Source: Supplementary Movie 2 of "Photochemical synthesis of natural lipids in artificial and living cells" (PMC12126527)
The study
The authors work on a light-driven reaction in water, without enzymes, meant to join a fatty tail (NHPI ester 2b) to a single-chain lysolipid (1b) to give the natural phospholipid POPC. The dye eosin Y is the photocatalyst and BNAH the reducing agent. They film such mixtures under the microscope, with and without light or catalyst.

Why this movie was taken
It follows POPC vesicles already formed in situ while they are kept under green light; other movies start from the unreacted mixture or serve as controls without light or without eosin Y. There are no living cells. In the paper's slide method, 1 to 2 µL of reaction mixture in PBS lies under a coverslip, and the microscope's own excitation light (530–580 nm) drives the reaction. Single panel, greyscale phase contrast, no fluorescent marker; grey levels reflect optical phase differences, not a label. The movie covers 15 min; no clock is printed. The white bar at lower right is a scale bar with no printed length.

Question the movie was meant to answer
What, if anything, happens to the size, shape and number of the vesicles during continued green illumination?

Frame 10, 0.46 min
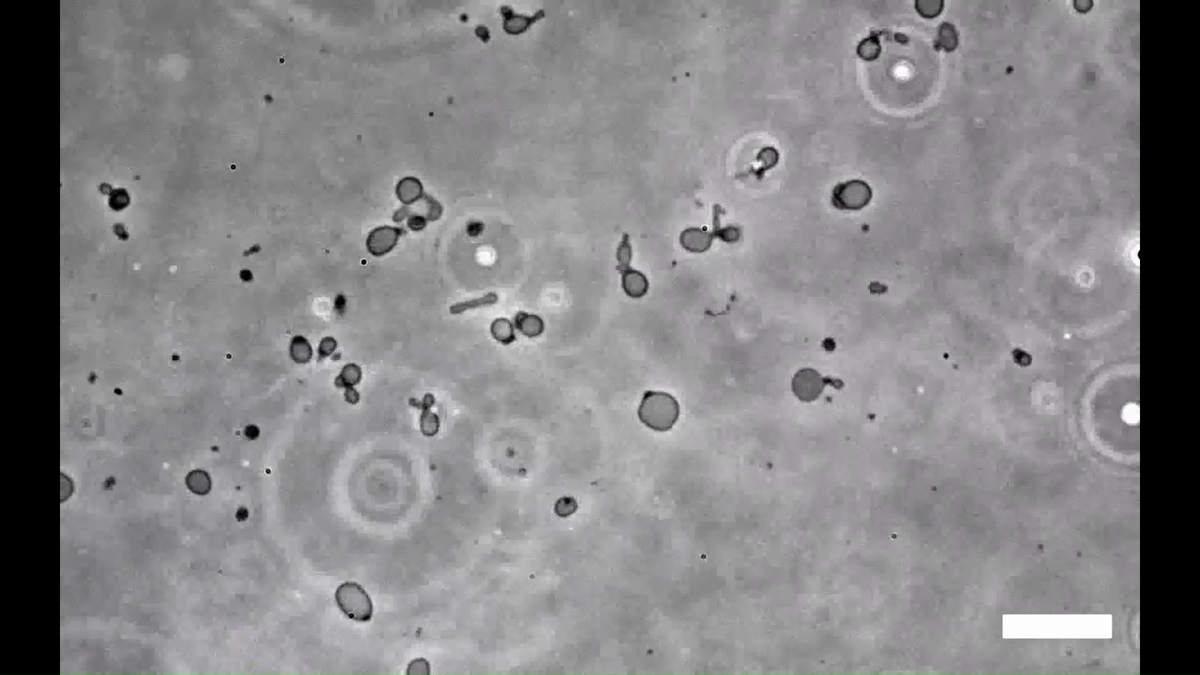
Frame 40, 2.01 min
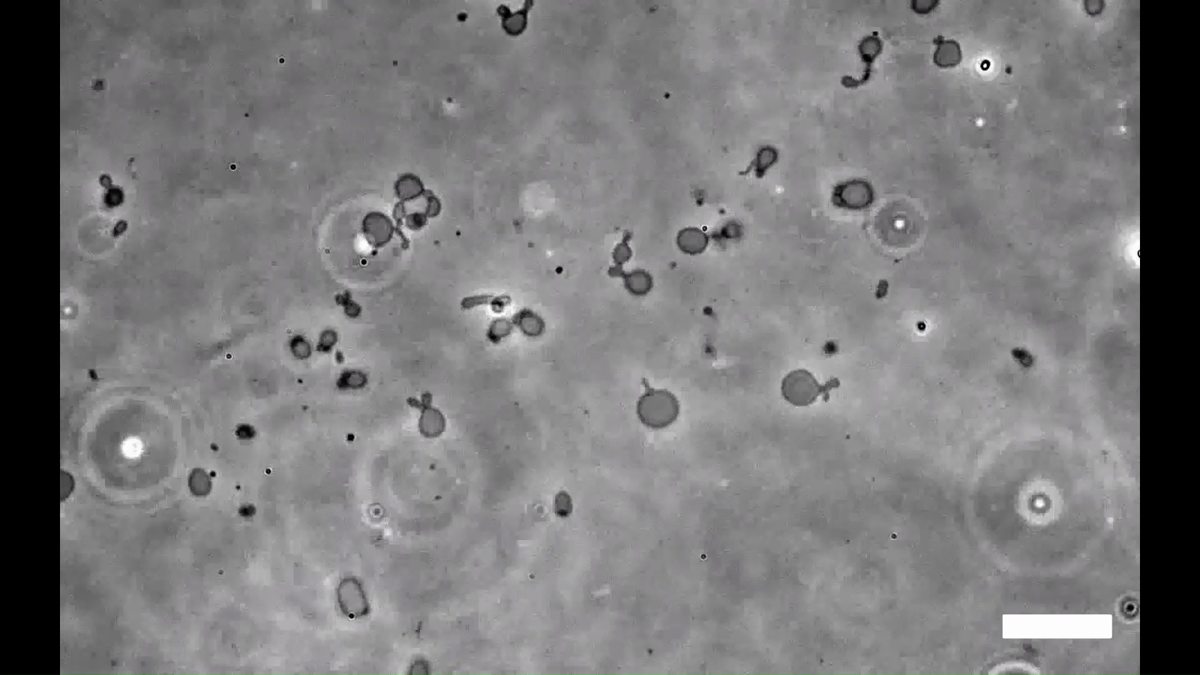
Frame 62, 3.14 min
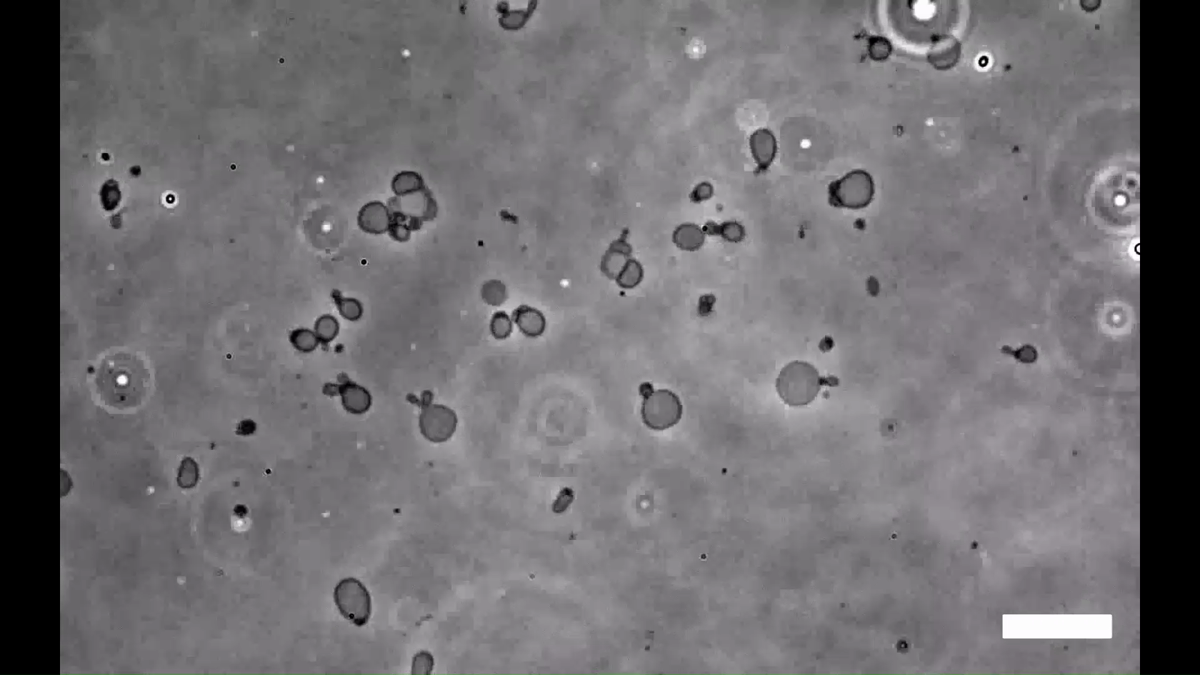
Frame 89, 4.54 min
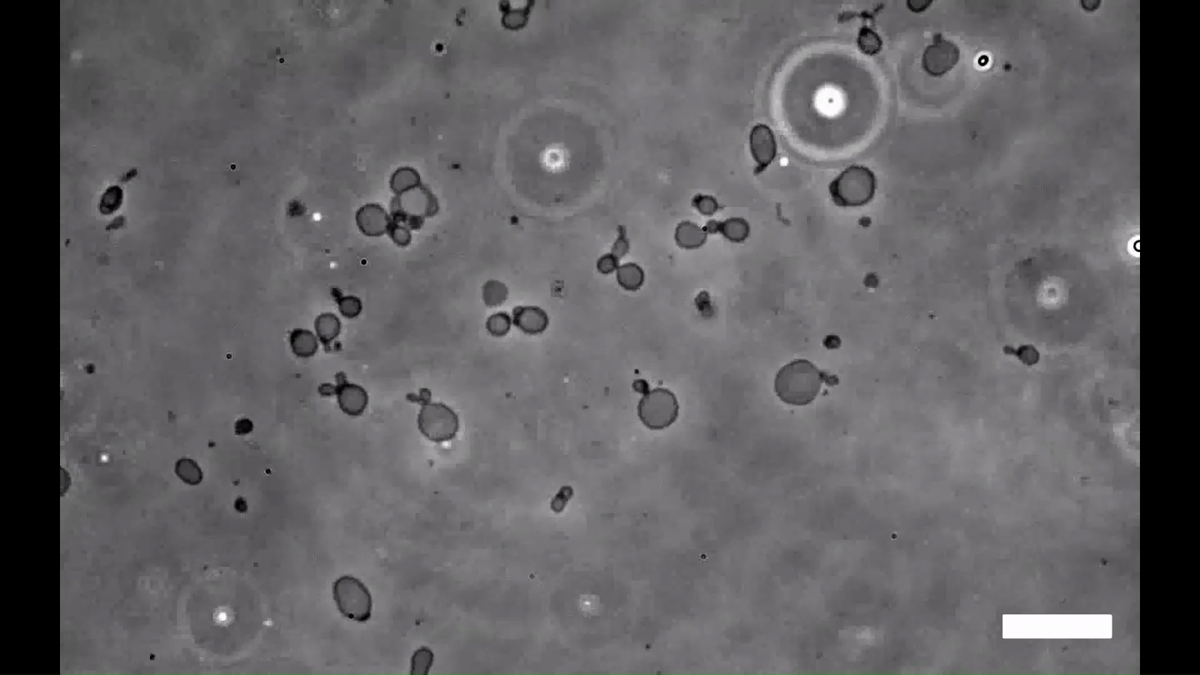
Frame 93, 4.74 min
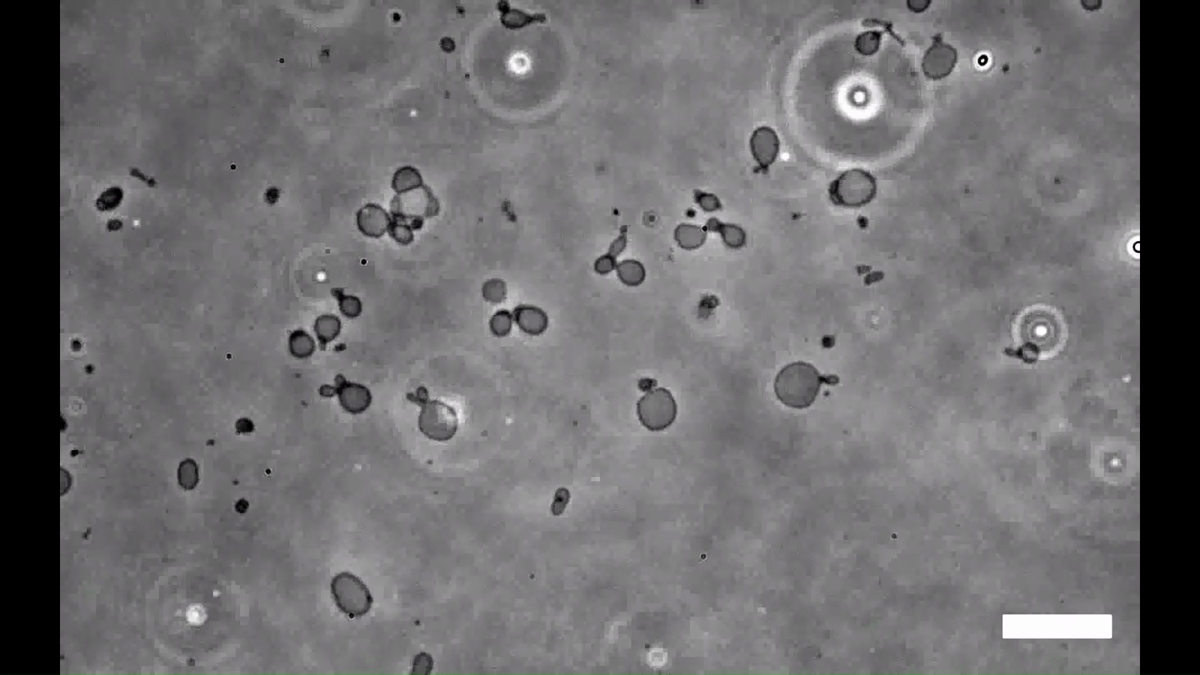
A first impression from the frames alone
Tubule snaps into a pale round body that never grows afterwards. The tubule keeps its length, bends sharply, then becomes round within about one frame interval and stays so. The new body is uniformly pale grey with little dark rim, unlike most vesicles of its size, stays about the same size for 12 min, and later becomes three-sided. Inference: it may be a flattened disc or thin-walled sac instead of a taut sphere. The step is too fast for lipid synthesis, so either sudden water entry through a pore or a switch between two shapes at similar area would fit. Its failure to grow suggests that being a single open vesicle under light is not enough for growth.

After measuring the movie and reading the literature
Fatty-membrane tubule flips into a flat disc
One free membrane tubule became a pale round body within seconds, with too little membrane to make a ball of that width, and two vesicles in a sister movie switched between the same kinds of shape in both directions, so the round body is most likely a flattened disc and not a water-filled sphere.

What cannot be tested here comes first: there is no 3D view, no dye for membrane or pores, and no matched light-on/off test on tubules. Flatness is inferred from two-dimensional images and the cause is unknown.

The event is real, once. The one persistent free tubule of Movie 2 bends from frame 48, broadens at 51, is a paddle with one arm at 52 and a round body from 53. The paddle links the two shapes in place, and there is no splice or refocus there.

The round body projects 485 px against 447 px for the tubule. A sphere that wide would need 1.27-1.41 times the tubule's membrane and 2.5-3.2 times its volume, at five of five thresholds. An ideal disc of equal area and volume would be about 20% larger than seen, so partial swelling remains possible. The profile is flat, rim/core 1.06 against 1.9-2.2 in six other vesicles, and the outline later becomes three-sided. The score is not specific: a dark-control body with a visible rim also scores low.

The best support is Movie 1. Two vesicles change between round and tubular or armed shapes about six times each way, usually in one or two frames, and their round phases are flat in 12 of 12 measured frames. Inflation to a sphere should not reverse like this. Of the reader's two options, the shape switch at similar area is supported and water entry as main cause is not. A contact with a neighbour's bud at frame 52 may have been a trigger.

In the dark movie 0 of 3 tracked small bodies switched, and Movie 3's star did not return; this does not show that light is needed. The body's growth is +1% while five others gain 6-74%. This is one object, and a pale Movie 1 body did grow, so the inference about what growth requires is unsupported.

The paper prints more than its text says. Supplementary Fig. 9B-C is this field, with the tubule at 15 min and the round body at 30 min. Fig. 3i prints the Movie 1 shapes, and Supplementary Fig. 16A a slower tubule-to-round change. None is described as an interconversion in the passages read. Disc-cylinder and prolate-oblate changes are known, as is light-driven sphere-rod switching. This is a new case of known vesicle physics; the two-way flips in two vesicles are what remains.

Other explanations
1. Water entry through a pore giving a sphere (about 8%). For: speed, roundness, and the body is smaller than an ideal disc. Against: needs about a third more membrane and 2.5-3.2 times the volume in seconds; Movie 1 equivalents reverse in one or two frames.
2. Fusion or transfer from the neighbour's dark bud, touching at frame 52 (about 9% as main cause; may be a trigger). For: timing. Against: bending and broadening already at 48-51, neighbour and a bud persist, summed darkness does not rise.
3. Rotation end-on or replacement (about 2%). Against: paddle and residual point at 52-53; end-on width would be about 9 px, not 25.
4. Disc first seen edge-on (about 1%). Against: 54 px long, 25 px wide, and it bends.
5. Splice or compression (below 1%); persists 12 min.
6. Slow shortening and inflation, as the printed Supplementary Fig. 16A tubule, about 1% here: that takes over 100 s and ends as a dark round body.

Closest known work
PMC4503622 (opened), nearest: lipid insertion takes vesicles sphere to disc-like oblate to cylindrical prolate to division over minutes, explained by area difference and reduced volume. Same two shapes and physics; opposite direction, no quick two-way flips in the passages read.
PMC9224789 (opened, review): fatty acid vesicles go prolate to oblate to stomatocyte to sphere after NaOH injection; it cites theory for the oblate-prolate transition. So prolate to oblate after a chemical stimulus is already in print.
PMC10690792 (opened; same group): azobenzene vesicles switch reversibly from sphere to rod with light colour; round state is a sphere and light isomerises the lipid.
PMC12126527 (opened, source): same movies; prints the shapes, not the interconversion.
Abstract only: PMC12550850 (deflated disc-shaped vesicles), PMC11214096 (nanotubes to sheets at condensates), PMC7986748 (Min proteins deform flat vesicles to tubules), PMC6336860 (growth and budding with phospholipid synthesis).
Left as new: two-way, seconds-scale flips between round flat bodies and tubules or arms in 2 Movie 1 vesicles during enzyme-free phospholipid synthesis, plus the one-way Movie 2 case.

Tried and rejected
Failed runs: a check (memory), a check (no output), redone in checks. A check growth seeds were wrong; redone in a check, where the 'mid' track still failed and pairL duplicated pairR.
Results against my reading: the ideal disc overpredicts projected area by about 20%. The rim/core score is not specific to discs: the dark-control body scores 1.12-1.25 but shows a rim and inner spot when viewed; in my first report I called it pale, which I withdraw. The pale-body scan also picks up ordinary vesicles, so its counts are not a frequency; it does include a pale body in Movie 1 whose area rises from 851 to 2253 px (frames 109-155), against 'pale bodies do not grow'. One ordinary vesicle grew only 6%. In the dark movie the 3 bodies were never seen to become a flat round body (round and pale 0 of 326 frames for each of the two armed ones), but three bodies that may differ in size and age cannot show that light is required. Movie 3's star went one way only. Purified POPC also forms rods and round vesicles.

